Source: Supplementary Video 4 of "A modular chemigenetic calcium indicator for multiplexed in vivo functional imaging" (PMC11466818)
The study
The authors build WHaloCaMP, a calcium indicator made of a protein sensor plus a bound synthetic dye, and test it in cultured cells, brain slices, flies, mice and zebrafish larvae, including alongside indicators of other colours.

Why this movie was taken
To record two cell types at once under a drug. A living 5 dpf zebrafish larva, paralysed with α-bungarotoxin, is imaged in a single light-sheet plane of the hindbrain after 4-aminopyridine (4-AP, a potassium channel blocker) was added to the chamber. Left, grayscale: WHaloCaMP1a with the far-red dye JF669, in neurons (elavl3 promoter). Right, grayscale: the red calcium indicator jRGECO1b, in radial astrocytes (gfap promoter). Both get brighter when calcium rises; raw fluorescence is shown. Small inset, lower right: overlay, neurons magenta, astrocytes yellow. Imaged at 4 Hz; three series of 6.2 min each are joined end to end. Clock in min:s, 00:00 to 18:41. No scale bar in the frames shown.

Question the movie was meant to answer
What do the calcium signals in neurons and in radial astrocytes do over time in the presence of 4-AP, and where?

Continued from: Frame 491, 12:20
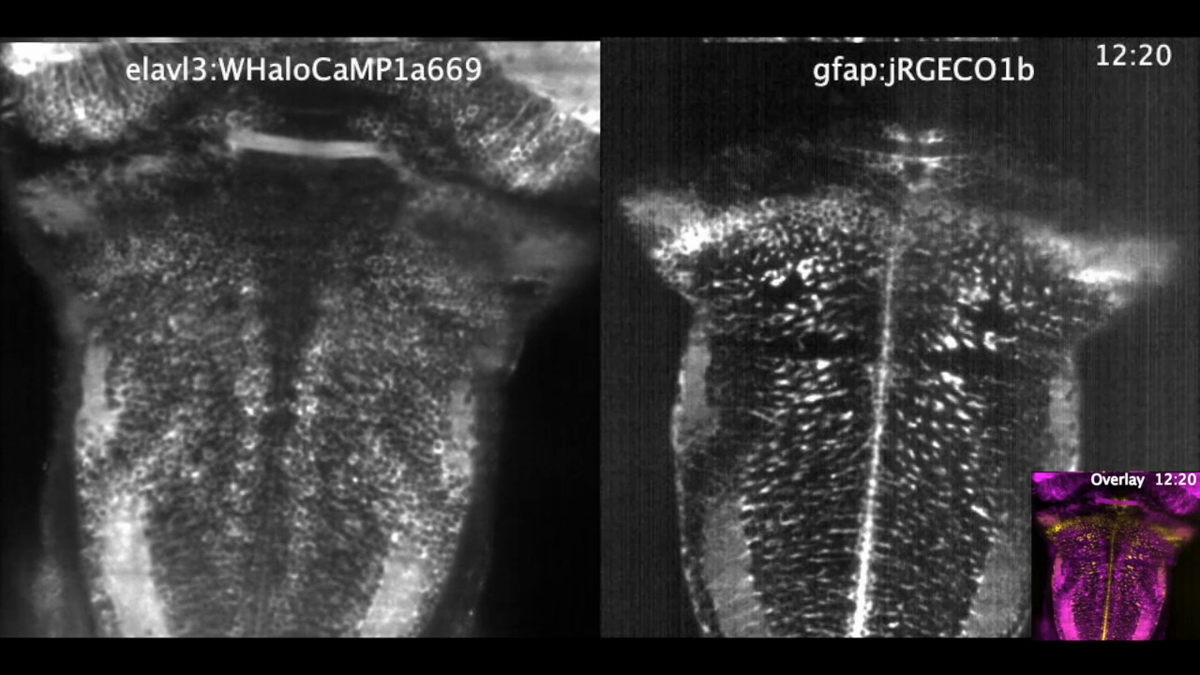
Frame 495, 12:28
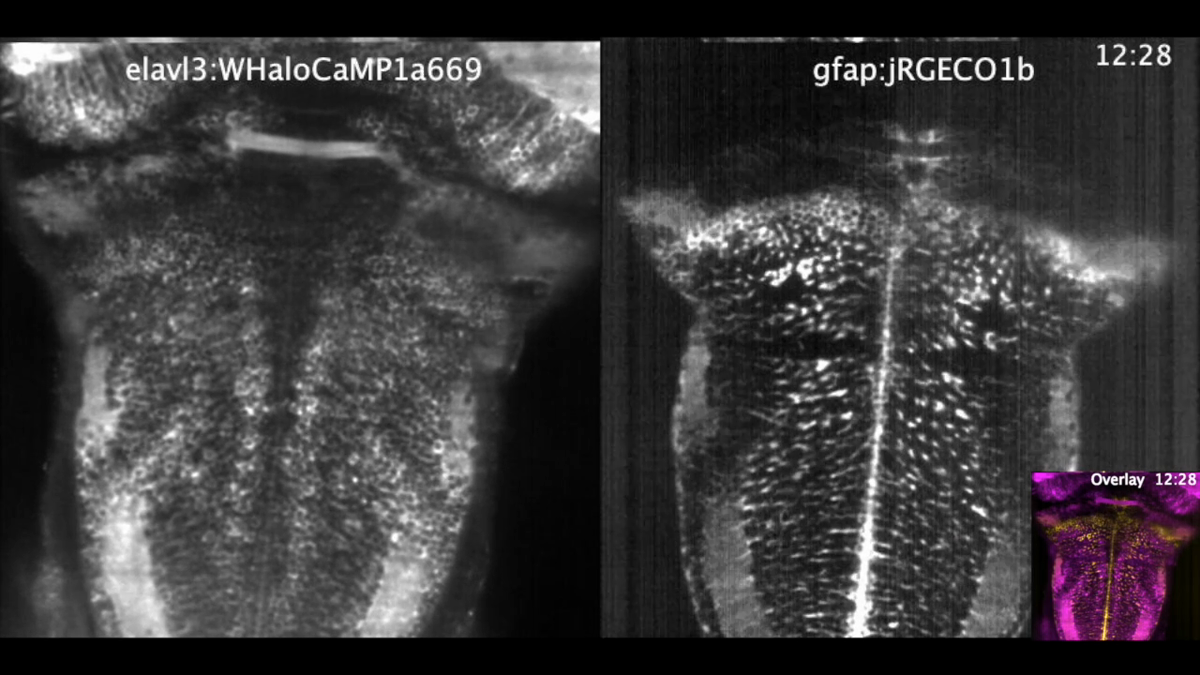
Radial astrocytes pass the peak of this response in their outer processes while calcium is still climbing at the midline. jRGECO1b peaks at 12:24 in the outgoing processes and in one front lateral corner, the other corner having peaked at 12:20; by 12:28 all are falling. The fine processes crossing the front midline lead the decline. At the same time the honeycomb of glial signal around dark, round profiles at the medial front edge, probably neuronal cell bodies wrapped by glial processes, rises to 12:24 and stays high. The midline seam climbs through 12:28, by 15–20% above rest, both at its front end and further back.

This is the same lateral-to-midline delay as in the first response, so it is a regular feature of the strong responses seen so far. Inward spread along each cell, or later store release near the cell bodies, could produce it. Thin processes have much membrane for their volume, which would speed their extrusion of calcium.

Neurons have already finished the burst that preceded this response: WHaloCaMP1a in their front lateral neuropil is back near its earlier level by 12:24–12:28. Glial calcium again peaks after the neuronal activity has passed.

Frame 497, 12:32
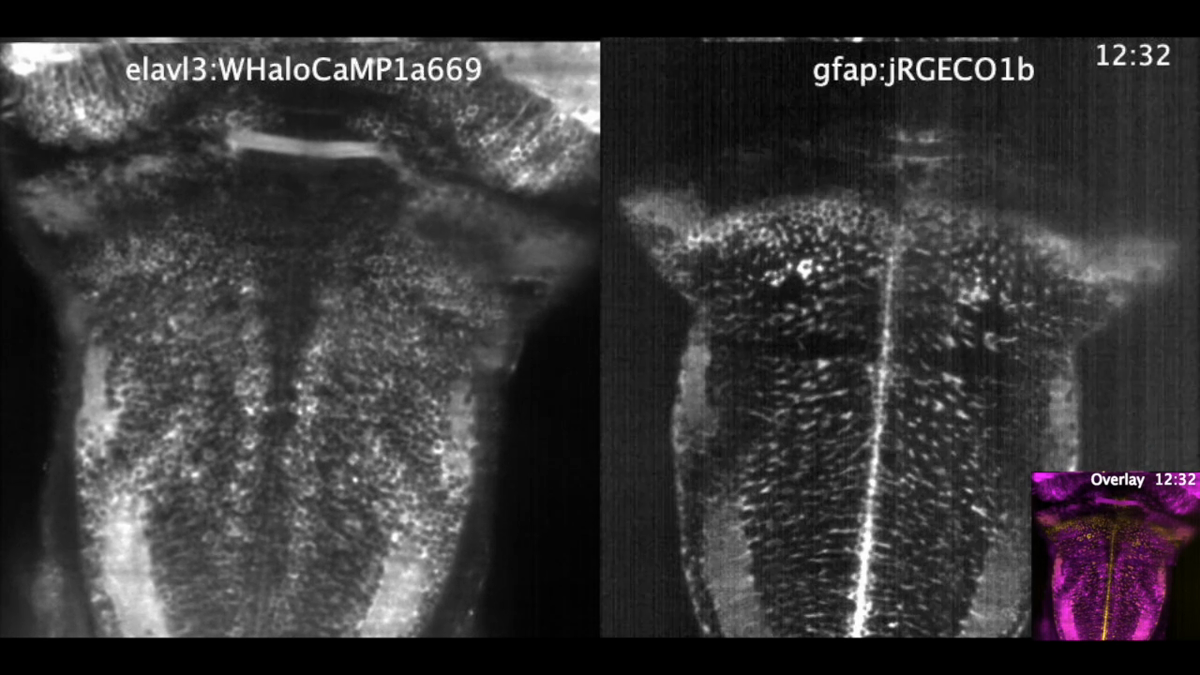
Radial astrocytes appear to clear most of their calcium within four seconds, but part of this fall was probably not recorded. Between 12:28 and 12:32 jRGECO1b drops to near rest in the outgoing processes, both front lateral corners and the medial honeycomb together; only the midline seam and the front-most profiles stay slightly raised. The first strong response needed 12–16 s for the same loss. The join between the second and third series lies near here, so a pause in recording is the likelier explanation than unusually fast pumping, and neither clearance speed nor order can be read from this step.

What survives the step is still informative. The midline seam remains nearly 10% above rest, consistent with its late rise. Within the bright front cluster, one ring-shaped profile stays bright while its neighbours fade, so strong expression explains that profile but not all of the cluster's signal at the peak.

Neurons show no burst at these moments and keep a similar WHaloCaMP1a pattern. The trigger has therefore ended, and astrocytes return to rest with 4-AP still presumably present, which again points to pulsed rather than continuous drive.

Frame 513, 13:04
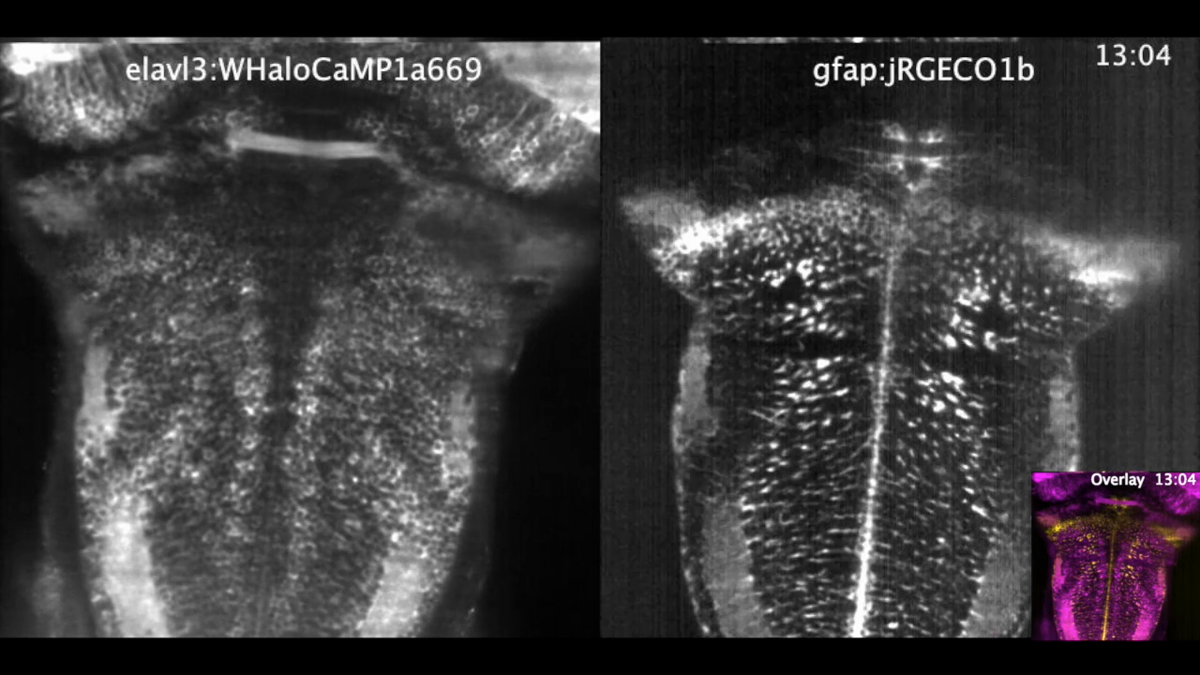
Radial astrocytes settle and then launch another widespread calcium rise, again just after a neuronal burst. jRGECO1b stays near rest from 12:36 to 12:52. At 12:56 neurons in both paramedian columns brighten together, by about 9% on one side and 5% on the other, with the neurons' front lateral neuropil. At the same moment astrocytes start to rise in the lateral neuropil, one front lateral corner and the fine front midline processes. By 13:00 that corner is at its highest so far, the lateral neuropil is about 20% above rest, and the outgoing processes are climbing; by 13:04 the processes flanking the dark gap peak, with a weaker rise toward the tail. The medial honeycomb is rising and the midline seam has barely begun.

The two columns, which took turns early in the recording, now fire together. Loss of that alternation suggests that 4-AP has tipped the balance toward shared excitation, so one event could release transmitter or potassium on both sides at once.

The clock interval since the previous response is about 40 s, but a pause at the join near 12:28–12:32 may lengthen it. The neuronal burst is over by about 13:04, so the glial rise again outlasts its probable trigger.

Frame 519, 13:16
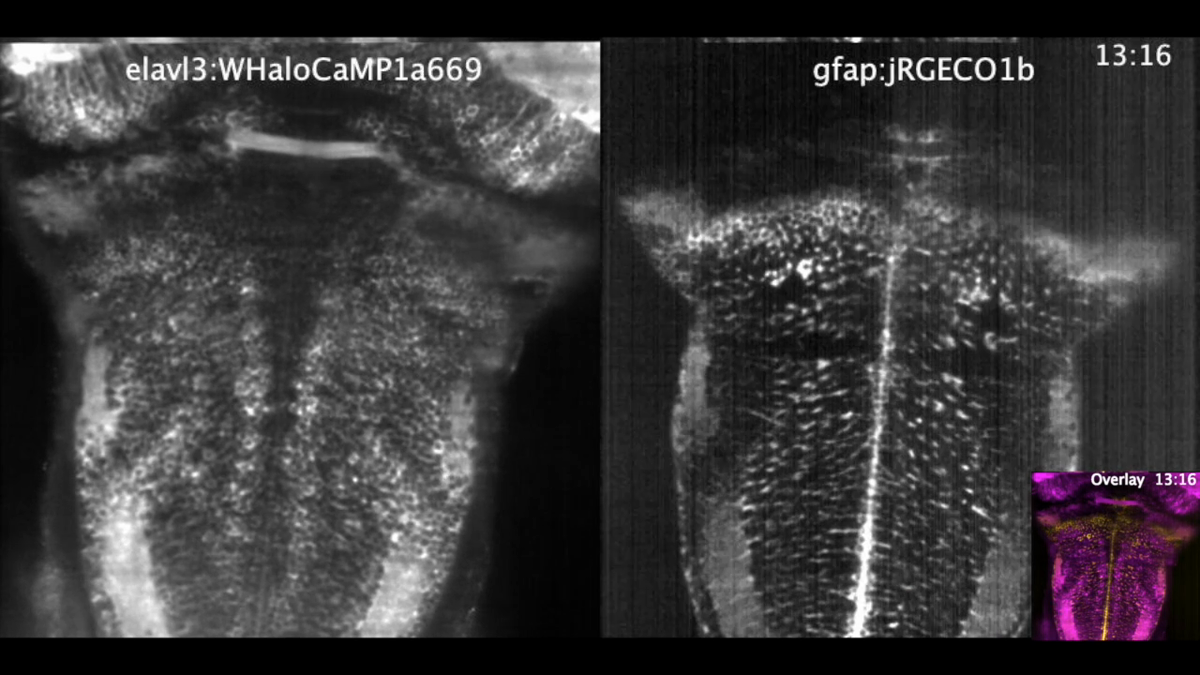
Radial astrocytes pass the peak of this response near 13:04 and begin clearing calcium, but medial territories peak late. jRGECO1b falls steadily from 13:08 in both front lateral corners, in the outgoing processes around the dark gap and in the fine front midline processes. Meanwhile the honeycomb beside the front midline, on one side, brightens through 13:08–13:12 and eases by 13:16. Calcium along this front edge therefore shifts from lateral to medial over several seconds. This could reflect spread within or between astrocytes, or simply slower local store release.

The midline seam again joins last: its front end keeps rising through 13:16, to about 17% above rest, while the processes are well into their decline. No series join falls here, so a decline over about ten seconds is reliable.

Neurons are quiet through most of this decline. The burst that preceded the response is over, and WHaloCaMP1a stays near its earlier level in the paramedian columns and front lateral neuropil until 13:12, with only a slight rise in one column by 13:16. Glial calcium is therefore moving toward the midline without further visible neuronal drive.

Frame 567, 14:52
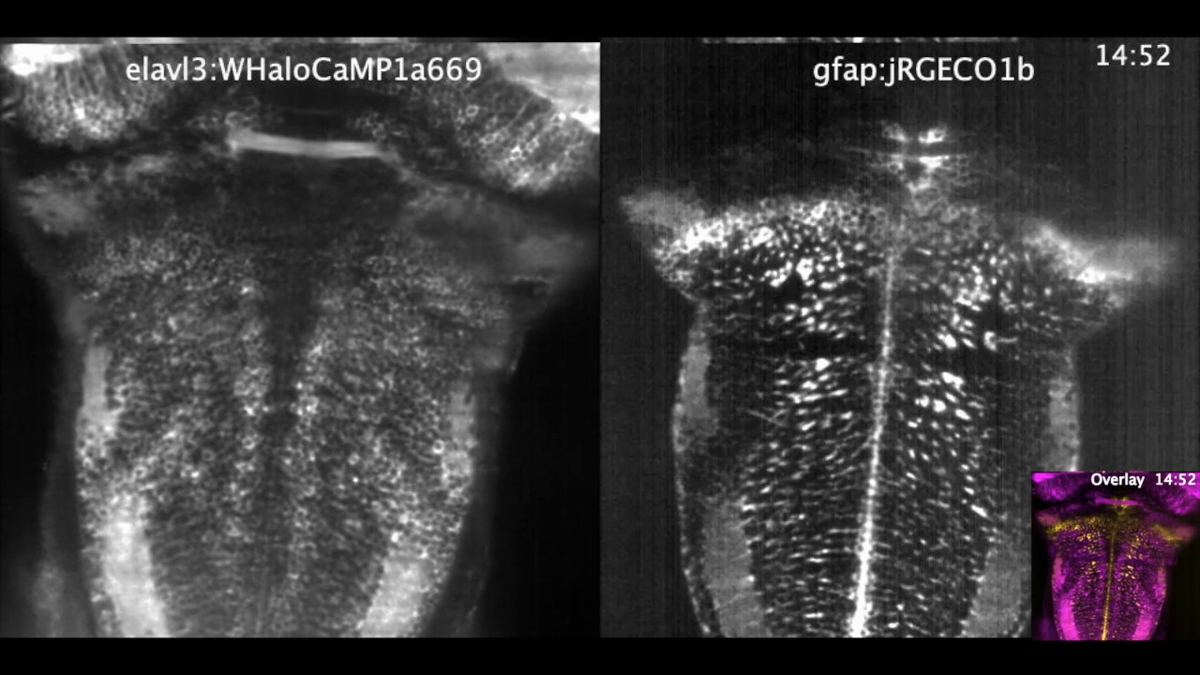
Radial astrocytes make two weak responses and then a strong one, while the neuronal bursts ahead of them become smaller. At 13:20 one paramedian column brightens by about 4%; jRGECO1b then rises a little in the front corners and outgoing processes to 13:28–13:36, as the midline seam makes a second small rise. At 13:56 neurons rise by about 2% in their front lateral neuropil, and astrocytes follow at 14:00–14:08, mainly in one front corner and the processes flanking the dark gap. Both fade.

At 14:32 the same column rises by about 4%. One front lateral corner starts up at 14:36 and is nearly as high as at 13:00 by 14:40. The processes climb in steps and reach their peak only at 14:52, with the other corner and the fine front midline processes; the medial honeycomb and seam are just starting. This response takes some 16 s to spread, so recruitment is slower than at 13:00.

Graded recruitment again fits: weak triggers engage the most sensitive endings, while stronger or repeated ones bring in most processes. Large glial responses now follow small neuronal bursts, so astrocytes may have become easier to excite, perhaps through fuller stores, or the driving neurons may lie outside this plane.

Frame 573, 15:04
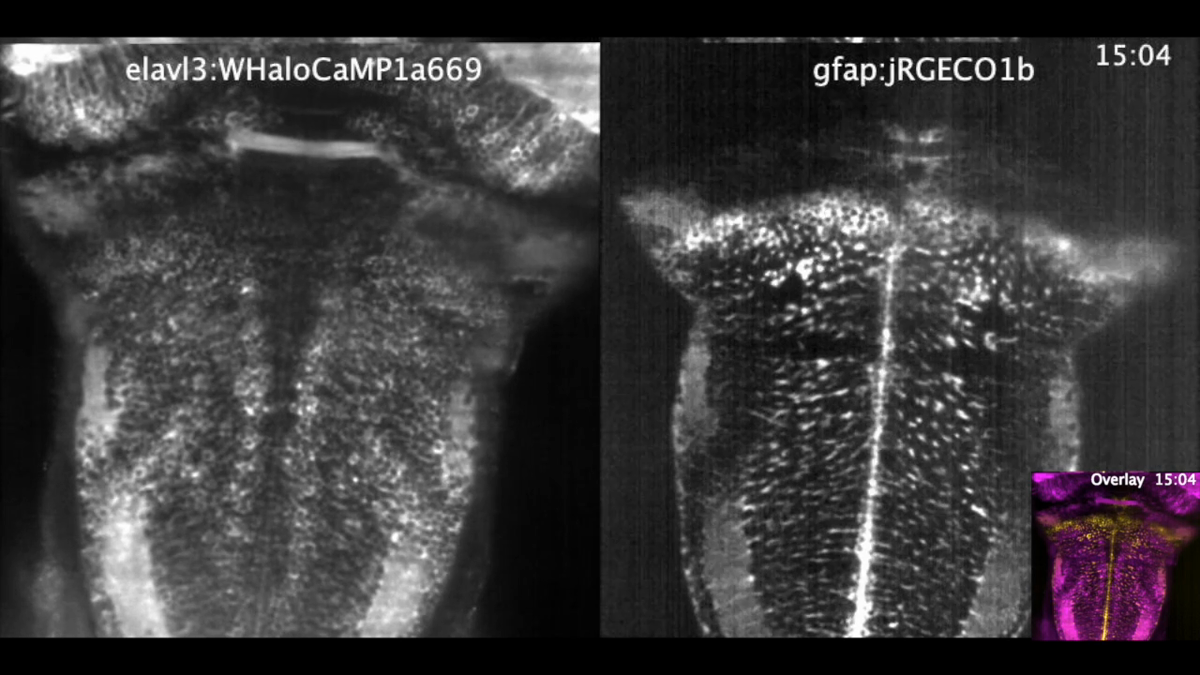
Radial astrocytes pass the peak of this response in their outer processes, and calcium moves strongly into the midline, where their cell bodies lie. From 14:56 jRGECO1b dims in the outgoing processes around the dark gap and in the fine front midline processes, and the front lateral corners fall by 15:00–15:04. The medial honeycomb jumps by 14:56 and stays bright through 15:04, with a weaker rise across the midline.

The front end of the midline seam climbs from about 10% above rest at 14:52 to about 45% at 15:04, more than twice its gain in any earlier response. Late arrival at the midline is therefore regular, but its strength is new: cell bodies that barely answered before now respond fully. In mouse astrocytes calcium can likewise pass from distal processes to the cell body over seconds, depending on arousal (PMC11089000, PMC10278990). Inward spread is the likely reading, although slower store release near the cell bodies could produce the same lag.

Neurons show no clear burst between 14:56 and 15:04. A faint rise in the neuronal signal along the front edge and midline copies the astrocytes' shape and timing, so it is probably leakage from the brighter glial signal.

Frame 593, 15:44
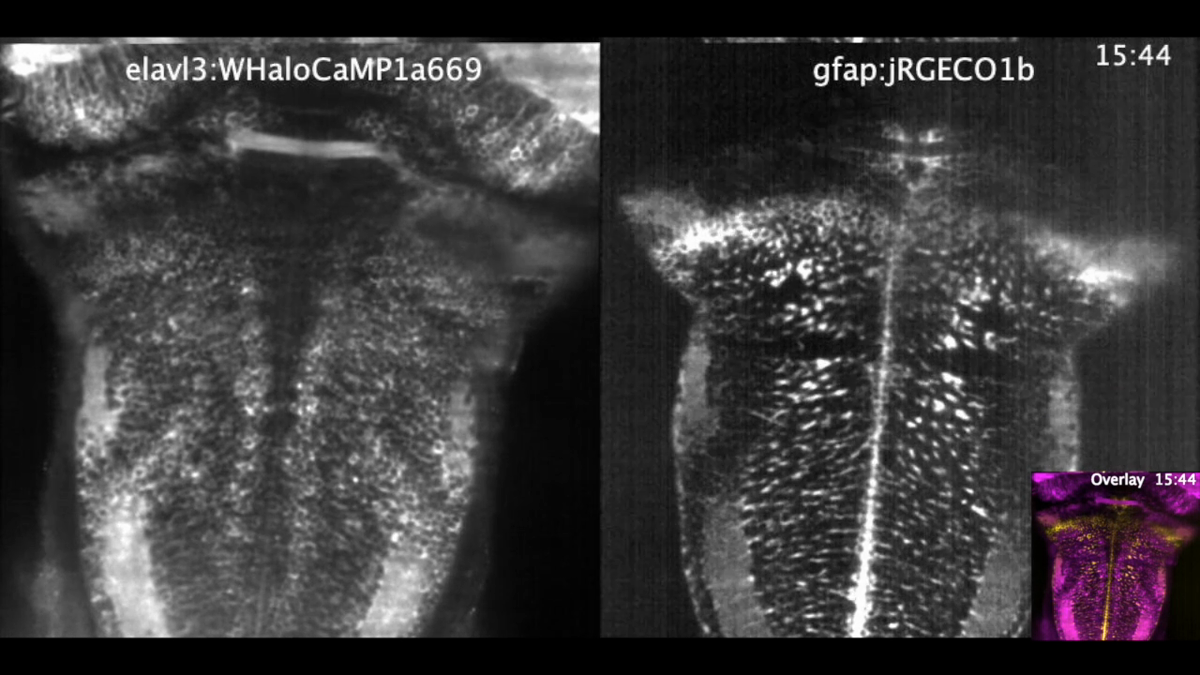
Radial astrocytes are re-excited before the last response clears, recover incompletely, then rise again. From 15:08 jRGECO1b rebounds in the outgoing processes and front lateral corners while the honeycomb and midline seam are still bright, so incomplete recovery does not prevent another calcium rise. The seam keeps climbing to 15:16, about 70% above rest at its front end. By 15:24 the processes and honeycomb have faded strongly, while the seam fades more gradually to 15:36. The outgoing processes fall only to about 10% above their early resting level before the next rise.

That rise starts at 15:36 in one front lateral corner, and by 15:44 includes the other corner, the processes flanking the dark gap and the fine front midline processes. The medial honeycomb and the front of the seam remain low, again placing the start in the outer endings.

Neurons give a weak lead: at 15:32–15:36 WHaloCaMP1a rises by 1–2% in their front lateral neuropil and one paramedian column, just as or before the glial corner rises. Responses now start within less than a minute, probably because release of transmitter or potassium is more frequent and stores retain enough calcium, but the visible neuronal bursts are shrinking rather than growing.

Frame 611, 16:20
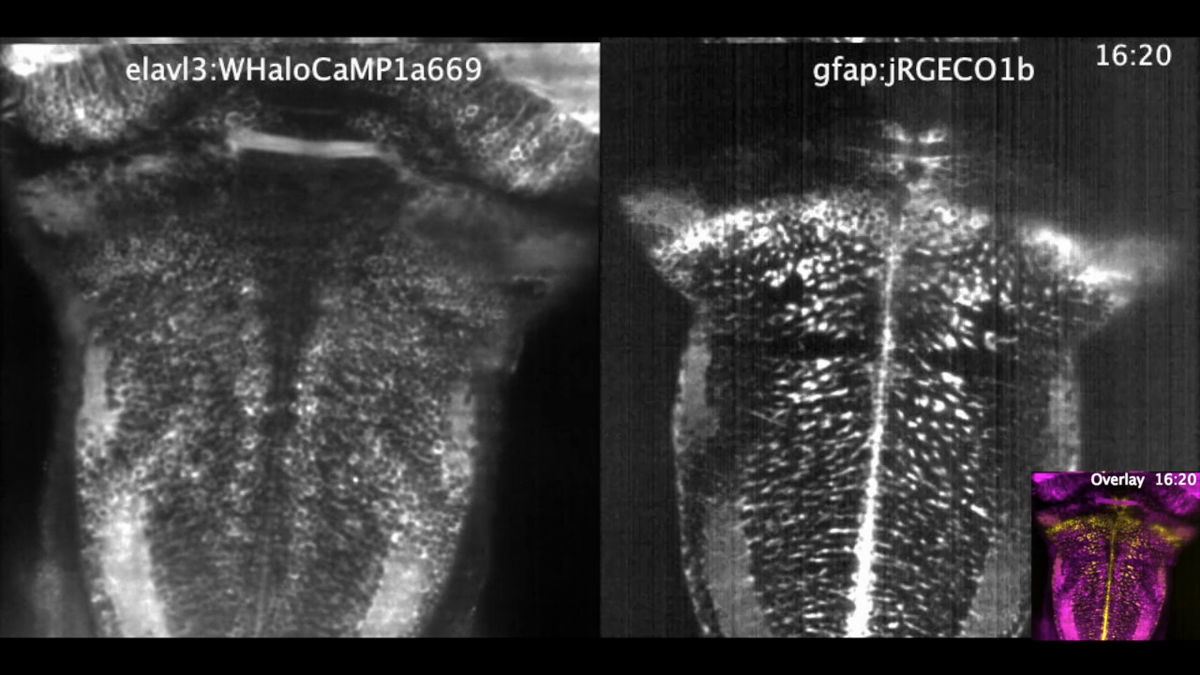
Radial astrocytes clear the last response only partly, show a small rise, then fire a broader one from a raised baseline. jRGECO1b peaks in the outgoing processes at about 15:48, as the midline seam rises; the seam's rear part gains far more than its front end, and the medial honeycomb barely joins. The cell-body region can therefore answer without strong recruitment along the front edge, probably through processes running to it locally.

The processes bottom out at 16:00, still about a quarter above their early resting level. A small rise at 16:04–16:08 in one front lateral corner and the processes fades slightly, and from 16:16 calcium climbs again in both corners, the processes and the honeycomb on both sides of the midline, including a patch that was faint before. At 16:20 the processes and corners are near their highest, while the honeycomb and the front of the seam are still rising. The lateral-to-medial delay is thus shorter than before, a few seconds, but not lost. Stores primed by recent responses probably bring slower territories to threshold sooner.

Neurons show no clear burst in the paramedian columns or neuropil ahead of this response, so its trigger is too brief, too weak or outside this plane.

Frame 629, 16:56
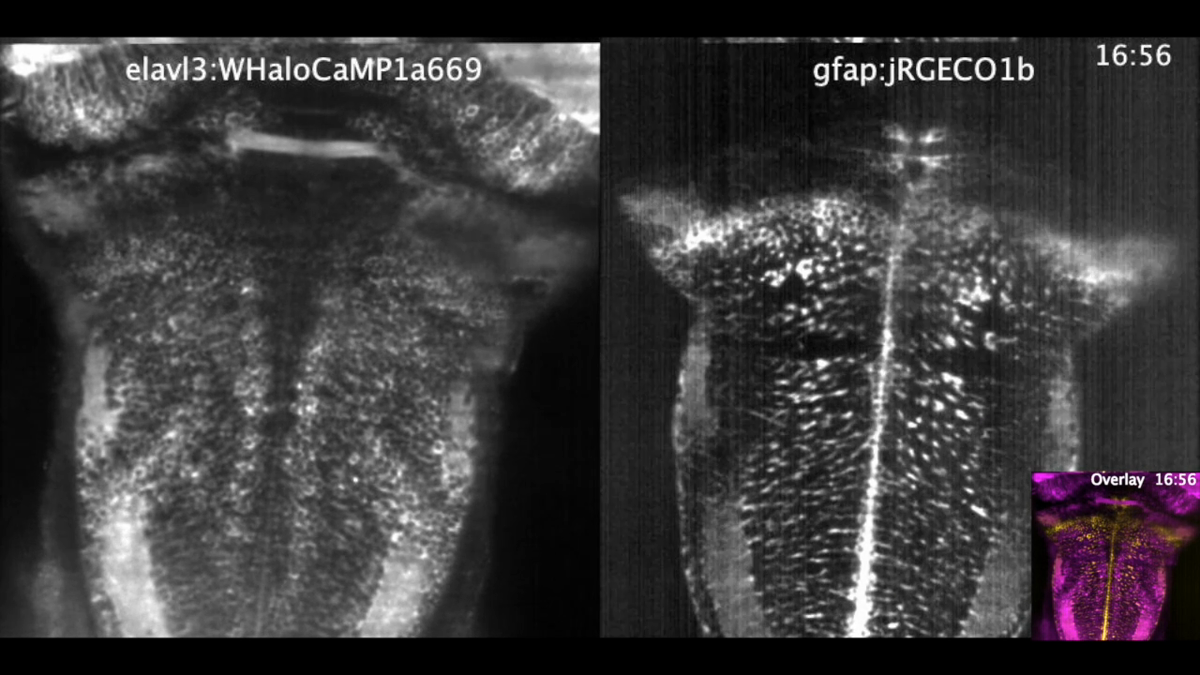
Radial astrocytes carry this response to the strongest midline involvement so far, then fail to return to rest. jRGECO1b in the outgoing processes peaks at about 16:24, and the medial honeycomb is at its brightest from 16:24 to 16:36. The front end of the midline seam climbs to 16:28, when it shines about twice as brightly as at rest, and fades through 16:56. Processes and both front lateral corners rebound at 16:36–16:40 before the seam has cleared, so a second trigger probably arrives within 20 s of the first.

By 16:56 the outgoing processes are still nearly half above their early resting level, and the corners about 30% above theirs. Lateral neuropil toward the rear, by contrast, sits near rest, so this is not a change of illumination or display. Calcium entry, continued receptor drive or slowed pumping could each hold the processes high.

Neurons show no burst that matches. Their front edge and midline brighten faintly at 16:28 with exactly the astrocytes' shape, probably leakage from the glial signal. Large, lasting glial calcium thus coincides with little visible neuronal bursting, as if the astrocytes no longer needed strong neuronal drive, or were damping it; neither is shown here.

